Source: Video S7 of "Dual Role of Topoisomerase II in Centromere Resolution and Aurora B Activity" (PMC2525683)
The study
The authors remove topoisomerase II, an enzyme that untangles DNA, from cultured Drosophila S2 cells by RNAi, or block it with the drug ICRF-187. They film living cells and ask what the enzyme does at centromeres and in the attachment of chromosomes to spindle microtubules.

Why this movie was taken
It appears to be the untreated control for the ICRF-187 movies; the caption names no treatment, and the text pairs it with the control cell of the drug experiment. The S2 cell stably expresses GFP-α-tubulin (microtubules) and CID-mCherry (centromeres). Left panel: merge, tubulin green and CID red. Middle: CID alone, shown black on a light background (the caption calls it CID-GFP, probably a slip for CID-mCherry). Right: GFP-α-tubulin alone, also black on light. Confocal z-stacks of ten optical sections covering 10 µm were taken every 30 s; the file has 36 frames. No clock or scale bar is visible in the frames checked.

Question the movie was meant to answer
In a cell without inhibitor, how are the centromeres connected to spindle microtubules, and how do centromeres and spindle behave over time?

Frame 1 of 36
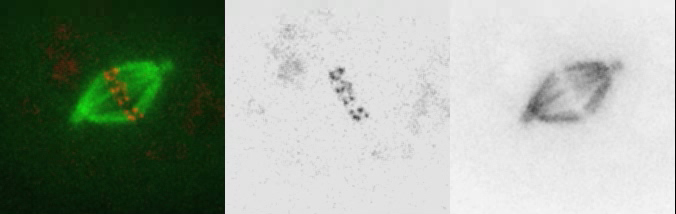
The cell is in metaphase or very close to it, with its chromosomes held at the middle of a bipolar spindle by opposing pulls. CID, the fly CENP-A histone, marks the centromeric chromatin on which each kinetochore is built, while GFP-α-tubulin shows the microtubules; chromosome arms are unlabelled. Thick microtubule bundles run from two focused poles toward the equator and fade out close to the CID spots, as expected of kinetochore fibres ending on kinetochores. The spots form a narrow plate across the spindle, many of them in twos that probably represent sister centromeres facing opposite poles, although crowding in a projected stack prevents pairing every one.

In dividing cells generally, cohesin and any remaining DNA entanglements resist the pull on sisters, and the resulting tension stabilises correct attachments. Once all kinetochores are attached, the spindle checkpoint is satisfied and cohesin is cut. Topoisomerase II removes the entanglements and may also shape the centromere so that its sisters face opposite ways. The drug experiment asks whether losing this activity causes faulty attachments, such as one centromere bound to both poles. This cell, apparently untreated, sets the baseline: no CID spot lies stranded near a pole, but one frame cannot show whether the alignment is stable or when anaphase will begin.

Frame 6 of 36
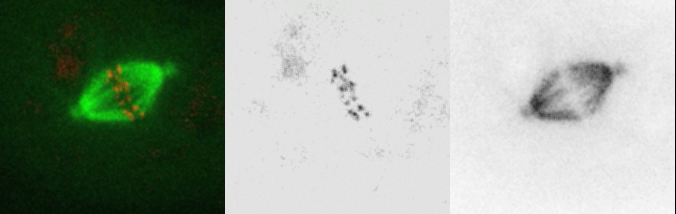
The cell stays in metaphase through these two and a half minutes: every resolvable CID spot remains near the equator, moving only slightly, and no group heads for a pole. This supports stable alignment. In places the spots form two facing ranks, each beside fibres from its own pole, as expected of sister centromeres attached to opposite poles and still linked, although crowding still prevents complete pairing.

This stillness is probably an active balance. In other S2 spindles, tubulin flows poleward along the fibres at about 0.05 µm/s while spindle length holds (PMC3080273); uniformly labelled tubulin cannot show that flow here. Tubulin in the spindle brightens by about 30% with no change in spindle length, so the fibres may be gaining microtubules, or the spindle may be settling into better view.

The fibres converge on broad poles, and a small tubulin-rich knob sits just beyond each one, possibly a centrosome held loosely; S2 spindles depend less on centrosomes than embryo spindles do (PMC3080273). The cell has not entered anaphase; whether its checkpoint is already satisfied cannot be seen with these markers.

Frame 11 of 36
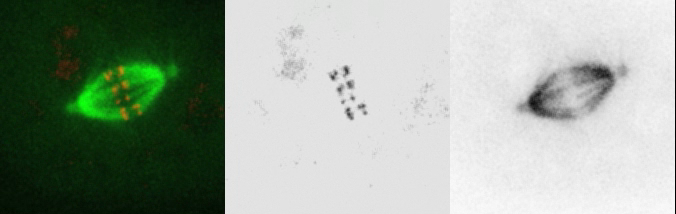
The cell still holds its chromosomes at the equator, but its sister centromeres are now more clearly bioriented. CID spots that were crowded have resolved into two facing ranks, with about four pairs or pair clusters lying roughly along the spindle axis and tubulin-rich fibres approaching each rank from its own side. No CID spot strays toward a pole or sits between the ranks, so this cell shows no obvious sign of one centromere being pulled both ways.

The gap between ranks widens slightly and gradually over these two and a half minutes, while pole-to-pole distance barely changes. The centromeres may be stretching under balanced pull, or the spindle's small turn may simply show the pairs more side-on. Loosening cohesion just before anaphase is also possible, but nothing has yet moved poleward far enough to call it. The continued pairing suggests that sisters are still linked, though the links themselves are unlabelled.

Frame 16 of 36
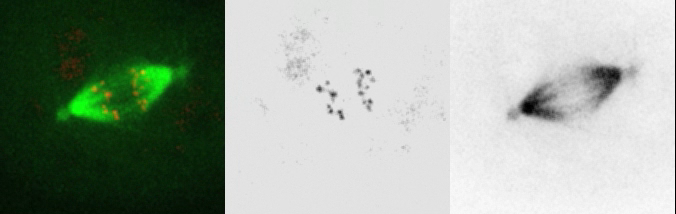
The cell has entered anaphase: sister centromeres have lost their linkage and are moving apart almost together. The two CID ranks separate slowly at first, then clearly from about frame 14, and by frame 16 a wide gap free of CID lies between them. Separase has presumably cut cohesin after the checkpoint was satisfied, though neither is labelled.

Both ranks stay at the ends of tubulin-rich fibres from their own pole, and no centromere lags, which supports the bioriented attachments inferred in metaphase. The poles move apart by about 15–20% as the spindle lengthens and narrows, while rank-to-pole distance falls only a little. Spindle elongation (anaphase B) therefore supplies most of this first separation, with fibre shortening (anaphase A) only beginning. In most other S2 cells the two movements start together, and in the rest poleward movement starts first (PMC3080273), so this cell's early reliance on elongation is notable. Faint microtubules still span the gap, probably interpolar ones that could slide the halves apart.

The clean parting suggests that centromeric DNA is disentangled; the unlabelled arms could still be linked.

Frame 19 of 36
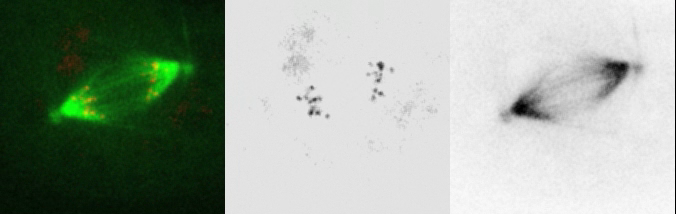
The cell is now pulling its sister centromeres poleward faster than it lengthens the spindle. Over these 90 seconds the gap between CID ranks doubles, while the poles move apart by about 10–15%. Rank-to-pole distance falls by a quarter to a third, so kinetochore-fibre shortening (anaphase A) has become the larger contributor, with anaphase B still under way.

Each rank moves as a loose group. A few CID spots at the spindle's edge trail slightly, but they stay at the ends of fibres from their own pole and none remains in the gap. That argues against lasting attachment to both poles or a persistent centromeric tether.

As the centromeres leave, microtubules between the ranks resolve into fine, continuous-looking bundles, probably overlapping antiparallel interpolar microtubules. In fly embryos, kinesin-5 is proposed to slide such overlaps apart, and S2 cells share the basic elongation mechanism (PMC3080273); the motor is not labelled here. A thin, probably astral, microtubule bundle also becomes clearer beside one pole, consistent with the astral growth known in anaphase.

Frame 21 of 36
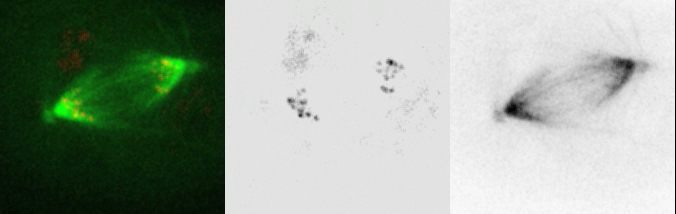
The cell is still separating its sister centromeres, but over this minute the balance shifts toward spindle elongation (anaphase B). The gap between the CID groups grows by roughly 30% and the poles move apart by about 10%. Rank-to-pole distance is still falling, by roughly 15–25%, so pole separation now supplies a little more than half of the gain and fibre shortening the rest. As the kinetochore fibres shorten, the groups become more compact beside their poles, leaving no CID in the gap. The edge centromeres that trailed earlier travel with their groups, so their delay probably reflects longer paths or geometry rather than faulty attachment.

Microtubules between the groups stay faint and bow outward around a tubulin-poor centre. They probably include interpolar microtubules sliding apart, while fibres fanning past the centromeres along the spindle's flanks may be growing toward the equator. A second thin, probably astral, bundle appears near one pole, further supporting astral growth. In other S2 cells, equatorial astral microtubules help trigger furrowing where they touch the cortex (PMC6398982), but no ingression can be judged here.

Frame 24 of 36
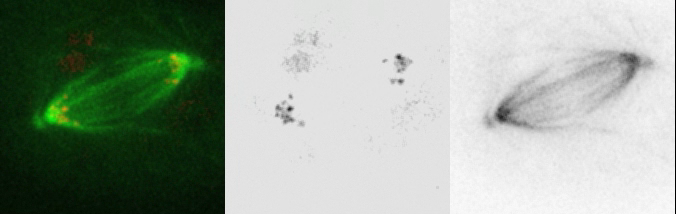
The cell is beginning to dismantle the fibres that pulled its chromosomes while the spindle keeps pushing its halves apart. Over these 90 seconds, tubulin at the poles dims by about a fifth, whereas the long bundles between the CID groups hold their brightness and become easier to follow. The midzone itself has not yet brightened and its tubulin-poor centre persists. Cytoplasmic tubulin signal stays steady, so bleaching is an unlikely cause, and kinetochore fibres are probably losing polymer first. In other fly cells, the crosslinker Feo (PRC1) works with the kinesin Klp3A at the midzone (PMC1894651); neither is labelled here.

The poles move apart by roughly 10–15% and the CID groups by nearly 30%. Spindle elongation supplies somewhat more than half of the added separation, with continued fibre shortening providing the rest. The groups compact further beside their poles. A few edge centromeres sit slightly behind but travel with their own group, and none enters the gap, so there is still no sign of a centromeric tether. No furrow can be judged yet.

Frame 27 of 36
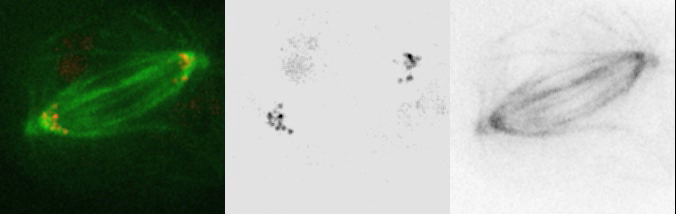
The cell now separates its centromeres mainly by lengthening the spindle (anaphase B). Over these 90 seconds the poles move apart by roughly 10% and the CID groups by about 17%, so elongation supplies about three quarters of the gain. Kinetochore-fibre shortening has slowed but not ended, while pole separation shows no obvious slowdown.

Tubulin keeps fading at the poles as the bundles between the groups become fewer, sharper and, for the first time, brighter, especially by frame 27. Interpolar microtubules are probably being gathered into thicker antiparallel bundles, which could help push the halves apart and prepare a central spindle; their overlaps and crosslinkers are unlabelled.

Long, faint microtubules now fan and arc from both pole regions. Some seem to arise near the small knobs beyond the poles, which strengthens their reading as loosely held centrosomes. Pulling on such astral microtubules at the cortex could also contribute to elongation.

The edge centromeres keep pace with their groups and none re-enters the gap. No furrow is evident.

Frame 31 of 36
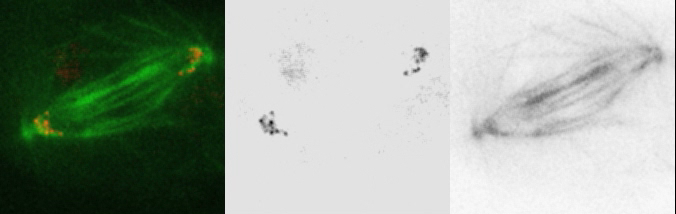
The cell is now taking its spindle apart at the ends and building it up in the middle, as late anaphase requires. Over these two minutes the poles move apart by only about 6–8%, more slowly than before, so anaphase B is probably winding down. The CID groups separate by about 13%, so a further approach to their poles still supplies roughly a third of the gain.

Tubulin fades around the centromeres while the bundles between the groups thicken, now strongest well away from both poles. The brightest bundle already shows two tubulin-rich segments with a paler stretch between them. This fits kinetochore-fibre breakdown and continued interpolar bundling into an early central spindle, the structure needed for successful cytokinesis in many systems (PMC1894651). Astral microtubules also lengthen into straighter fans, many from the knobs beyond the poles, as expected if these are active centrosomes.

A few edge centromeres form a short tail behind each group. They travel with it and none lies in the gap, so spindle geometry remains likelier than a tether. No furrow is evident.

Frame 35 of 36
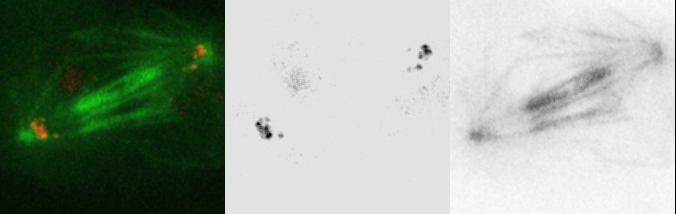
The cell stops lengthening its spindle and turns its interpolar microtubules into a compact central spindle. The poles move apart by only about 3%, nearly all of it by frame 33, and then hold, so anaphase B has ended or nearly so. The CID groups separate by about 7%, because they still draw slightly closer to their poles and compact, probably as the last kinetochore-fibre remnants shorten.

The interpolar bundles thicken and draw together, narrowing the central array by about a quarter, while their pole-facing ends fade back, leaving tubulin-poor zones beside the centromeres. Minus ends there are probably released and depolymerising, while crosslinkers hold the bundles together. Tubulin is still strongest in two segments flanking a paler middle, so brightness alone does not locate the antiparallel overlap. Faint asters persist at the poles.

One CID spot stands slightly apart from one group and a few from the other, more conspicuous as their groups compact. Each stays near its own pole, and none lies in the midzone, so segregation looks complete at the centromeres. The narrowing could reflect crosslinking or an early furrow pressing inward; the cell edge cannot be seen, so cytokinesis remains unseen.

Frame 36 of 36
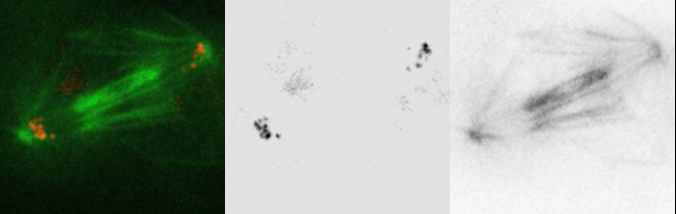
The cell barely changes in these last 30 seconds: the poles and CID groups hold their separation to within frame-to-frame variation, which supports anaphase B having all but ended. The central bundles keep their two tubulin-rich segments around a paler middle. Faint astral microtubules still fan from both poles, some appearing a little clearer, though that is within flicker.

Each CID group remains compact beside its pole. Its few outlying spots have not moved toward the midzone. The faint, diffuse CID-channel signal beside the spindle lacks the compact form of a centromere, so it is probably background rather than a lagging chromosome.

Over the whole movie, the cell holds bioriented sister centromeres at the equator, then separates them almost together from about frames 12–14, first mainly by spindle elongation, then faster as fibre shortening joins in, then again mainly by elongation. No centromere shows a lasting attachment to both poles, which is the baseline for the drug-treated cells. Unlabelled arm tethers and later cytokinesis remain untested.

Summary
Sister centromeres, bound by kinetochore fibres from opposite poles, are held at the equator until their linkage is lost; spindle elongation and fibre shortening then carry them apart. At 30 s per frame, this cell kept its CID spots aligned for about 5.5 min, with facing ranks clearest at 5 min (frame 11). The ranks parted almost together at about 5.5–6.5 min (frames 12–14), presumably when separase cut cohesin, which is unlabelled. Elongation supplied most of the first separation, up to 7.5 min (frame 16). Between 7.5 and 9 min (frames 16–19), fibre shortening outpaced it. Elongation then led again while shortening continued more slowly, and by the end the pole-to-pole distance had nearly doubled from metaphase.

From about 10.5–11 min (frames 22–23), tubulin faded at the poles and around the centromeres; bundles between the groups brightened only from about 13 min (frame 27), as expected when kinetochore fibres disassemble and interpolar microtubules form a central spindle. Elongation had stopped, or nearly so, by about 16 min (frame 33). CID groups sat compact beside their poles, with faint asters and no evident furrow.

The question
This movie answers the question clearly for overall behaviour and partly for attachment. In metaphase (frames 1–11), centromeres lie in a stable plate, and tubulin-rich fibres approach the two ranks from opposite poles, as bioriented sisters should. In anaphase (frames 12–21), the ranks part almost synchronously at the ends of fibres from their own poles, and none remains between them. By frames 31–36, every resolved spot is near one pole, arguing against lasting attachment to both poles.

Projection and crowding prevent tracing every fibre to one centromere, so brief or minor misattachments could be missed. Unlabelled arms could still be tangled. One cell, apparently untreated, supplies a baseline but cannot itself show what topoisomerase II does.

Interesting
Tubulin-rich knobs sit just beyond both poles from metaphase on, and late astral fans seem to arise near them (frames 6, 16, 27–36). They may be loosely held centrosomes, with pole focusing partly independent of them; in other S2 cells the pole protein Asp keeps centrosomes coupled to the spindle (PMC10047693). I am moderately confident; a centrosomin or Spd-2 marker would test identity, and Asp or dynein depletion whether it affects their tethering.

The central bundles end as two tubulin-rich segments around a paler middle (frames 31–36), and the array narrows by about a quarter to a third as they thicken. The pale zone could be a crosslinked overlap with less visible tubulin, or a gap between bundle halves; tagged Feo with the plus-end protein EB1 would locate overlaps and growing ends. The narrowing could be crosslinking or an unseen furrow: in other S2 cells, 97% begin furrowing within about 10 min of anaphase onset (PMC6398982), and this movie ends about 11 min after it. A membrane or myosin marker would tell.

A few centromeres trail at the inner edge of each group and still stand apart at the end (frames 21, 31, 36). Longer paths or spindle geometry seem likelier than arm tethers, but confidence is low. Labelled histone with centromere tracking could reveal stretched arms, and laser cutting between them could test for tension.

